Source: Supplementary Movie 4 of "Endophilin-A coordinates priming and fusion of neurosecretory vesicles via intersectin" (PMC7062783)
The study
The authors culture adrenal chromaffin cells from newborn mice lacking endophilins 1, 2 and 3 (triple knockout, TKO), and ask what these proteins, known as endocytic adaptors, do in vesicle release and membrane uptake. Controls are wild-type cells and littermate cells that keep endophilin 2 only.

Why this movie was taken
It is one example cell from a membrane uptake assay, the TKO counterpart of a littermate control movie. One live TKO cell is labelled with mCLING-Atto647 (shown in red), a dye that binds the plasma membrane and can be followed if membrane is internalised. Cells were stained for 1 min and rapidly washed. Single panel, spinning disk confocal, one plane through the middle of the cell, 37 °C. The caption says filming began 30 s after dye addition and lasted 8 min (the methods say up to 8 min after addition); 78 frames, interval not stated. The caption mentions no stimulation. No clock or scale bar in the frames.

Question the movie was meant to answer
Without endophilins, where is the membrane dye over these minutes, and does its distribution change?

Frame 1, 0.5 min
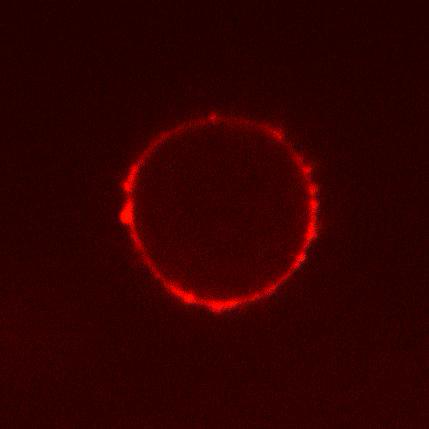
This chromaffin cell is an adrenal secretory cell that stores catecholamines in dense-core granules and releases them by fusing the granules with its plasma membrane. Each fusion adds membrane, so the cell must also retrieve it, through clathrin-coated pits and larger, clathrin-independent carriers. In other cells, endophilins help here: their BAR domain binds curved membrane, and their SH3 domain recruits dynamin, which cuts the neck, and synaptojanin, which helps shed the coat. This cell lacks all three. mCLING inserts into the outer leaflet and crosses membranes poorly, so the dye should enter mainly inside pinched-off membrane, and spots in the cytoplasm would report uptake. With no stimulation mentioned, the assay probably reads resting turnover.

At the start, nearly all the dye is in the plasma membrane, which forms a continuous, round outline around a dark cytoplasm with no distinct internal spots. The rounded, intact outline and dye-free interior argue against a leaky, dying cell. Labelling is uneven: several patches are brighter, and some bulge outward, so they are probably folds, microvilli or stuck dye clumps rather than endosomes. Pits still attached to the surface could not be resolved here. An empty interior this early is not yet evidence of a defect.

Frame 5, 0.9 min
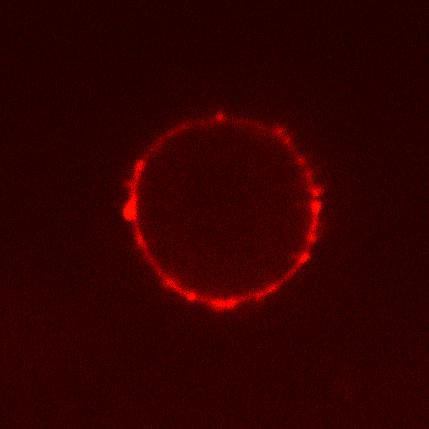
The cell keeps its dye at the plasma membrane: over these roughly 25 s no spot leaves the rim and the cytoplasm stays dark, so no uptake is detectable in this plane. Single small vesicles could still form unseen, because each carries few dye molecules.

The surface itself is not static. The largest bulge holds its place, while smaller patches beside it and on the opposite flank change shape, and several now stand out more sharply as beads on or just outside the outline. Most of these changes point outward or along the membrane, which fits small actin-supported folds or microvilli shifting through the optical section better than endosomes forming. One exception is a bead on the lower flank opposite the large bulge: by 0.8 to 0.9 min it carries a short, faint tail on its inner side, still continuous with the rim. That could be a small inward fold, or only the bead's own blur. The rim between beads looks a little fainter, but bleaching or a slight focus change could do that without dye leaving the surface.

Less than a minute after dye addition, this still cannot separate slow uptake from blocked uptake.

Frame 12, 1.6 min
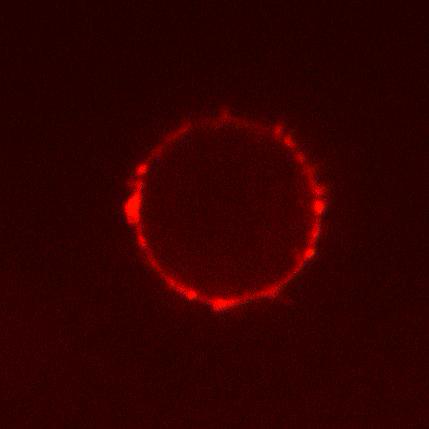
The cell still holds its detectable mCLING at the plasma membrane, with no discrete spot in the cytoplasm at 1.6 min. In other cells a clathrin-coated pit typically takes tens of seconds to a minute or so to mature, so some vesicles could have formed by now. They would stay invisible here until enough dye-loaded membrane gathered in endosomes, so slow and blocked uptake still look alike.

The surface keeps remodelling. The bead at the upper pole becomes a faint outward spur, and short, thin spurs come and go along the lower edge, which strengthens the reading of microvilli or small filopodia, probably actin-driven, over endosomes. The largest bulge broadens along the membrane but stays attached, as a shifting fold or a stuck dye clump would. The inner tail on the lower-flank bead persists, strongest near 1.0 to 1.2 min and weaker by 1.4 min, and never separates from the rim. A small inward fold would look like this, so it is not evidence of uptake. The upper rim looks weaker between beads, but focus drift or bleaching could explain that.

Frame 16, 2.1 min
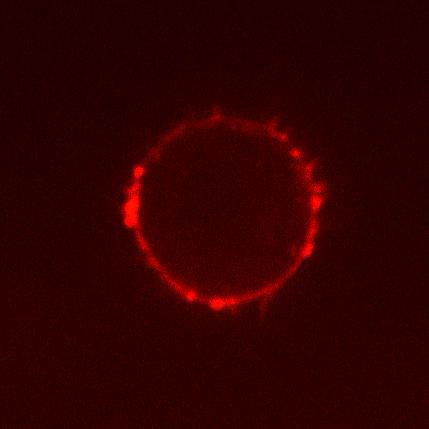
The cell still holds almost all its mCLING at the plasma membrane, but one site now deserves watching. The tail inside the lower-flank bead persists through the interval and at 2.1 min ends in a faint spot slightly apart from the rim. It could be a first small endosome, but an inward fold or tubule whose neck lies outside this plane would look the same. It has not moved deeper, so it does not yet show that membrane was cut free. A lingering attached invagination need not mean failed scission: in chromaffin cells many inward profiles stay open at the membrane (PMC9237132), and newborn mice lacking all three endophilins have been reported to have no scission defect in synaptic vesicle endocytosis (PMC12457278).

Elsewhere the activity is outward. Spurs on the upper flank opposite the large bulge become more prominent, and a thin process on the lower edge changes its angle and position, as flexible microvilli or filopodia would. The large bulge lengthens along the membrane but stays attached. The deeper cytoplasm remains free of distinct spots.

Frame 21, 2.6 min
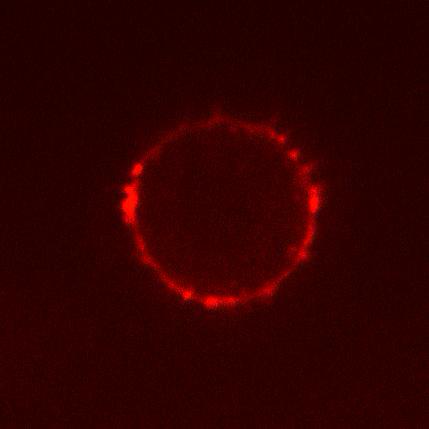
The cell still keeps nearly all its detectable mCLING at the surface, and the faint inner spot at the lower flank stays just inside the rim through the whole interval while the neighbouring bead dims and narrows. A dim gap separates it from the rim until about 2.4 min, but at 2.5 to 2.6 min the gap fills and the spot becomes the inner end of a short streak joined to the membrane. That favours an inward fold or tubule at this moment, because a freed endosome would not need to rejoin the rim. A vesicle drifting close enough to blur into the rim could still look similar.

The surface keeps remodelling around it. The thin process on the lower edge fades, and a low thickening appears on the membrane near its base, as if the process retracted, folded down or tilted out of the plane. Beads facing the large bulge across the cell draw together into one elongated patch, with only faint haze inside the rim just above it. No spot has travelled into the deeper cytoplasm, so uptake remains at most slight in this plane.

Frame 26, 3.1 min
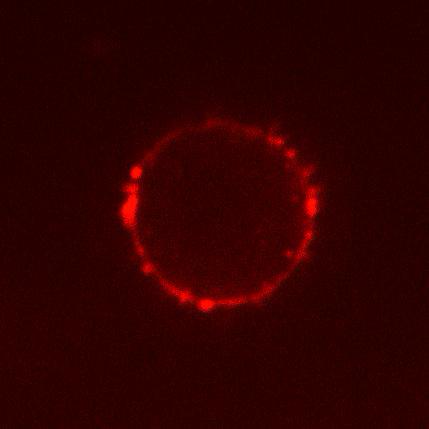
The cell may now be showing its first small internalised structure. The spot at the lower flank, hazy until about 2.9 min, sharpens into a compact point by 3.0 min, with a thin dimmer gap between it and the rim. That makes an endosome somewhat more likely than a broad inward fold. A narrow tubule, or an invagination whose neck lies above or below this plane, would still look the same, so scission is not shown. A second, much fainter spot just inside the bright patch higher on the same flank, barely detectable before, is clearest at about 3.0 to 3.1 min and rises above the background grain. Both stay in the cortex and the deeper cytoplasm remains empty, so any uptake is slight and involves very little of the labelled membrane.

On the surface, the spur at the upper pole fades after 2.9 min, as a retracting or tilting microvillus would. A bead below the large bulge gradually becomes rounder and more distinct on the membrane, probably a small fold coming into the plane.

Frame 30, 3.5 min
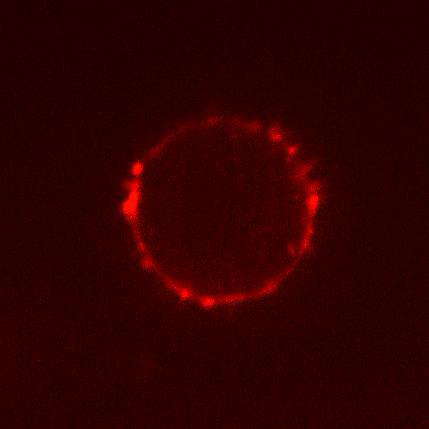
The cell still keeps nearly all its mCLING at the plasma membrane, and its one bright inner spot at the lower flank has now stayed in the cortex for well over a minute. The spot softens and lengthens slightly by 3.5 min but comes no deeper, and its small upward shift matches that of the whole cell. It behaves like something held near the membrane: an endosome caught in cortical actin, or a tubule still joined to the surface outside this plane. The lengthening slightly weakens the case for a compact, free vesicle. The fainter spot higher on the same flank can still be picked out at the same depth to 3.5 min, so it is probably real, although it is weakening.

At the surface, a bead beside the large bulge is distinct until 3.3 min, then blends into it. On the opposite upper flank, a patch broadens into haze across the rim, probably a fold tilting in the plane rather than membrane entering.

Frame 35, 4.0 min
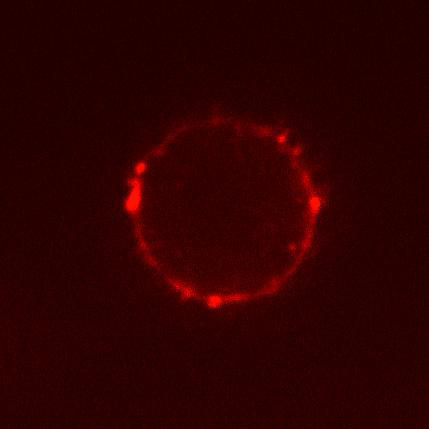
The cell still holds nearly all its mCLING at the plasma membrane, and the brightest inner spot, at the lower flank, remains cortical. After softening at 3.5 min, the spot is compact again by 3.9 to 4.0 min, with a dim gap to the rim and little change in depth. The bead on the adjacent membrane meanwhile flattens into smooth outline, so the spot is unlikely to be just that bead's blur. This slightly favours a small endosome again, though a tubule joined outside the plane still fits. The fainter spot higher on this flank fades out by about 3.9 min without going deeper. It had kept its place for about a minute, so it was probably a small endosome or fold that left the plane.

The broad haze on the upper flank narrows back into the membrane without leaving anything inside, which supports a tilting fold. A bead below the large bulge fades and the upper-pole spur reappears, so surface projections keep turning over. Halfway through filming, no dye has visibly accumulated in the deeper cytoplasm.

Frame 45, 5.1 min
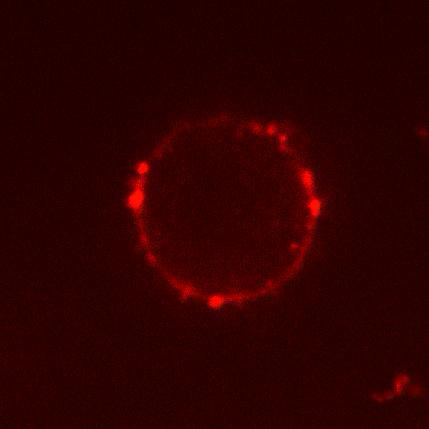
The cell still holds nearly all its mCLING at the plasma membrane a minute later, but small amounts now show at two new places inside it. A faint point appears in the deeper cytoplasm from about 4.1 min, on the same side as the lower-flank spot but roughly 40% of the way from the membrane to the centre. It recurs there to 5.1 min, so it is probably a small endosome, although it carries very little dye. At the polar end of the upper flank, a short streak reaches inward from the rim and lasts most of the interval. Its outer end stays joined, so an inward fold or tubule is more likely than a free vesicle. The lower-flank spot gains no depth, and its gap to the rim looks slightly narrower at 5.1 min, so a steady inward journey is unlikely.

The surface remodels most beside that streak. Patches resolve into a row of beads from about 4.6 min, and an outward spur, clear at 4.8 min, is gone by 5.1 min, probably as microvilli fold or retract. The large bulge becomes more compact as its upper part dims.

Dye-bearing material drifts through the medium at 5.0 to 5.1 min, well away from the cell. It is probably loose membrane or aggregate, which makes stuck clumps plausible for some surface beads.

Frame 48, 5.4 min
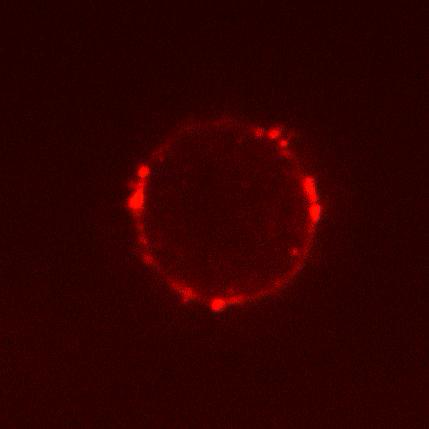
The cell still holds nearly all its mCLING at the plasma membrane, and its brightest inner spot behaves as part of the cortex. As the beads on the same flank shift slightly downward together, the spot shifts with them and lies, if anything, a little closer to the rim. A freely diffusing vesicle would probably wander relative to the membrane, so this supports an endosome held in cortical actin or a tubule still joined outside the plane, without separating them.

The inward streak at the polar end of the upper row loses its outer part, leaving a faint separate spot slightly deeper that is dimming at 5.4 min. Its inner end may have come free, or its neck may simply have tilted out of the plane. Another faint spot appears just inside the lower membrane at 5.4 min, after vaguer haze at 5.3 min, and one frame cannot distinguish early uptake from a passing fold. The faint point in the deeper cytoplasm is still just detectable, with no sign that more dye is joining it.

On the flank above the persistent spot, the upper bead lengthens along the membrane until it nearly meets its neighbour, probably as folds rearrange.

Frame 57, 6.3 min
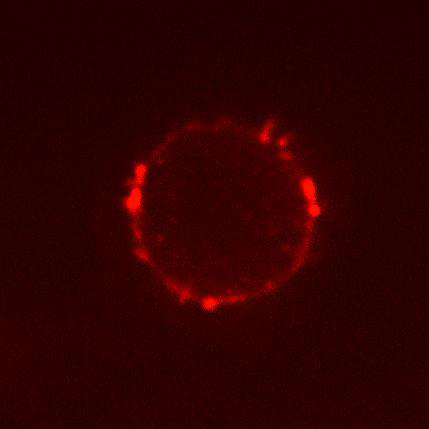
The cell's long-lived inner spot finally changes. It is at its brightest between about 5.5 and 5.9 min, then loses much of its signal within about 15 s and is barely detectable at 6.3 min. As it fades it lies farther from the rim by several per cent of the cell radius, and a faint bridge of dye seems to join it to the membrane at 6.1 to 6.2 min. A tubule tilting or stretching out of the plane fits this best. A freed endosome leaving the plane remains possible, and fading alone cannot show scission.

Elsewhere the interior is no longer quite empty. The faint point in the deeper cytoplasm on this side persists and is a little clearer at 6.0 to 6.3 min. A new spot inside the flank below the large bulge stands out from the background by 6.3 min, about a quarter of the way to the cell centre. Both are probably small endosomes carrying little dye. The faint spot inside the lower membrane never strengthens.

Across the cell from the bulge, two upper-flank beads merge by about 6.0 min, then form an outward spur, probably a microvillus or fold swinging into the plane. The bead at the lower pole slides along the membrane without entering. Nearly all detectable mCLING remains at the surface.

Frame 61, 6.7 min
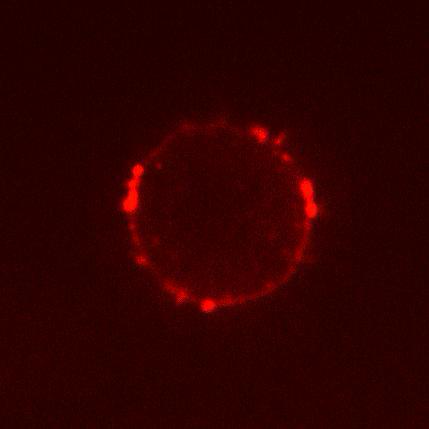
The cell still keeps nearly all its mCLING at the plasma membrane, but a few faint inner structures now last through the interval, which suggests slight uptake. One, just inside the membrane above the large bulge, emerges from haze beside the rim and by 6.7 min is a small point with a dim gap around it. Another, inside the flank below the bulge, persists and drifts slightly toward the membrane rather than inward. The faint point in the deeper cytoplasm on the opposite side also holds on, and is the only one far enough from the rim to make an attached fold unlikely. The other two could be small endosomes, or tubules joined to the surface outside this plane. The older lower-flank spot remains barely detectable.

At the surface, the upper-flank spur shortens by 6.5 min into a rounded bead that then spreads along the membrane, as a retracting or folding microvillus would. The beads within the large bulge link into a nearly continuous chain without entering. The deeper cytoplasm gathers no large amount of dye.

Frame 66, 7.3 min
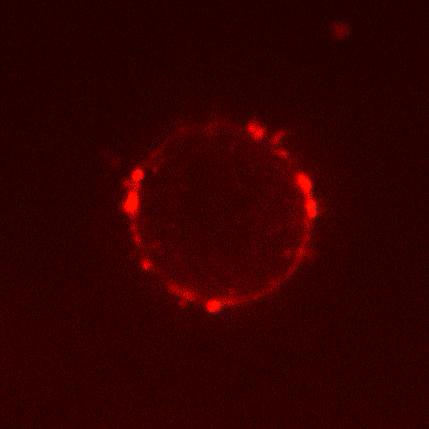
The cell still keeps nearly all its mCLING at the plasma membrane, and most of its faint inner structures remain cortical. The long-lived spot on the flank opposite the large bulge is distinct again from 6.9 min, just inside a bead on the rim. If it is the same structure, its earlier fading was probably a shift out of the plane, not a departure deeper. That favours an endosome held in cortical actin or a tubule joined to the surface, although a new structure at the same site cannot be excluded. The separate faint point in the deeper cytoplasm on this side stays in place to about 7.0 min and then weakens.

The point above the bulge lasts through 7.1 min, then blurs toward the rim. The one below the bulge also persists, now nearer the membrane than when it appeared, and looks drawn out toward it by 7.3 min. Both are as compatible with attached tubules as with endosomes, and neither shows inward transport.

The surface keeps rearranging: the bulge's chain of beads loosens at 7.1 min as a small spur appears between them, probably folds separating, while a bead lower on that flank becomes compact and brighter.

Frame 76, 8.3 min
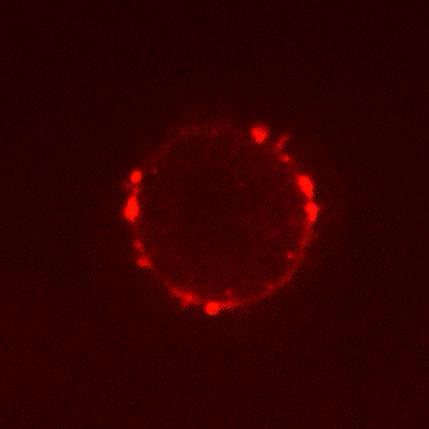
The cell ends this stretch with nearly all its mCLING still at the plasma membrane and a few small structures inside it. The long-lived spot on the flank opposite the large bulge strengthens and stays compact from 7.5 to 8.3 min. The bead beside it fades at once while the spot persists with a dim gap to the rim, so it is not that bead's blur. The point above the bulge also recurs, so its earlier blurring was not a return to the surface. A faint spot just inside the lower membrane is clearer from 8.0 min, while the one below the bulge fades.

These are probably a few small endosomes held in cortical actin, though tubules joined outside this plane remain possible. Faint points also recur well inside the cell, one near the earlier deep site and one toward the upper flank, each just above the background. If these are endosomes, some scission proceeds without endophilins, perhaps through other dynamin-recruiting proteins. That would agree with a report that newborn endophilin triple-knockout mice have no vesicle scission defect at synapses (PMC12457278). Very little dye reaches the deeper cytoplasm, so the movie shows slight uptake at most in this plane.

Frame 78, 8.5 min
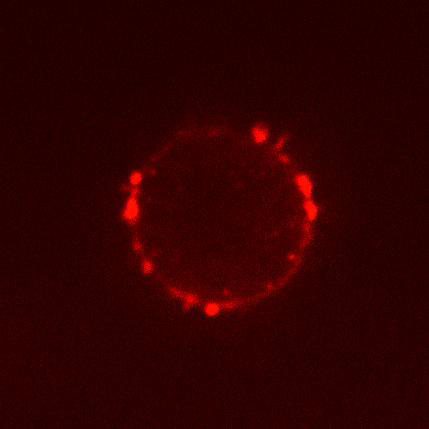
The cell ends the movie with nearly all its mCLING still at the plasma membrane and only a few small structures inside it. The long-lived spot on the flank opposite the large bulge remains compact, but its gap to the rim narrows at 8.5 min, so it is not heading inward. The spot inside the lower membrane sharpens into a small point with a dim gap beneath it, which makes a passing fold less likely there. The point above the bulge softens but persists. Small endosomes held in cortical actin fit these structures, as do tubules joined to the surface outside this plane. A faint point in the deeper cytoplasm, about a third of the way to the centre, is the best candidate for a separated endosome.

On the surface, a bead below the bulge shifts down along the membrane and rounds up, as a mobile fold or clump would.

After eight minutes, only a trace of dye has reached the deeper cytoplasm. The littermate control movie, filmed for the same time, ends differently: many distinct spots fill its cytoplasm, some deep. Slight uptake here therefore looks weaker than in that control, which fits weak membrane retrieval without endophilins. One cell of each kind cannot show that this is the rule.

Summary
Chromaffin cells add membrane when secretory granules fuse and must take it back by endocytosis. Endophilins usually help by binding curved membrane and recruiting dynamin and synaptojanin; this cell has none. mCLING marks the outer leaflet, so it should reach the interior mainly in pinched-off membrane.

At 0.5 min the dye formed a nearly continuous rim around an empty cytoplasm. From about 0.9 min a short inward tail grew on a bead at the lower flank opposite the large bulge. It showed a separate end at 2.1 min, rejoined the rim at 2.6 min, was a compact spot by 3.0 min, faded near 6.3 min and was distinct again from 6.9 min, if it was the same structure. Other faint cortical spots followed, above and below the bulge by 6.3 to 6.7 min and inside the lower membrane from about 8.0 min. A very faint point also sat deeper, 35 to 45% of the way to the centre, from about 4.1 to 7.0 min and again near the end. No spot was followed from the rim to the deep cytoplasm. Meanwhile surface spurs and folds, probably actin-supported, came and went, and the rim changed from an even line to bright beads joined by weak membrane, faintest at the upper pole.

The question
In this plane the dye stays overwhelmingly at the plasma membrane for the whole recording (compare 0.5, 4.0 and 8.5 min). Its distribution changes mainly along the surface, from an even rim to beads (2.6, 6.7 and 8.5 min). A few cortical spots appear (4.0, 6.7 and 8.5 min), probably small endosomes, though tubules still joined outside the plane would look the same. Only one or two very faint points lie deeper. The littermate control cell behaves differently: from about a third of the way through its movie, spots accumulate across its cytoplasm. At one detection threshold, away from the rim, about 30 lasting spots were found there against 2 here; a more permissive one gave about 40 against 9. So this TKO cell takes up visibly less membrane than that control cell. These are single cells in single planes with unknown display scaling, so showing that endophilin loss is the cause needs counts across many cells and a rescue.

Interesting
First, mCLING becomes concentrated in beads while the rim between them weakens by about 30%. Bleaching alone does not explain this, because some beads brighten and the dye summed over the cell in this plane stays within about 10% of its starting value. Membrane may gather in folds or unresolved invaginations, or dye may aggregate; focus drift may add to it. The littermate control beads at least as strongly, so this is not specific to endophilin loss. The outline also shrinks, by about 5% in radius here and 9% in the control, which could be focus drift or net loss of surface membrane. Z-stacks with a second membrane marker, or electron microscopy, would test this.

Second, the brighter inner spots stay cortical, the longest-lived near one site for minutes, sometimes with a visible link to the rim (2.6 min, probably 6.1 min). They could be endosomes held by actin or invaginations that have not separated; in chromaffin cells, actin and dynamin pull membrane inward and many such profiles stay open (PMC9237132). I am fairly sure of the confinement, not of the identity. Quenching or stripping surface dye, if mCLING allows it, would separate the two; actin disruption would test tethering.

Third, surface spurs turn over within tens of seconds. This suggests active microvilli, with moderate confidence. Changing spurs are also seen on the wild-type cell treated with an endocytosis inhibitor in another movie of this study, so they do not require endophilin loss. An actin reporter in TKO and control cells, with and without actin inhibitors, would show whether endophilin loss alters their turnover.

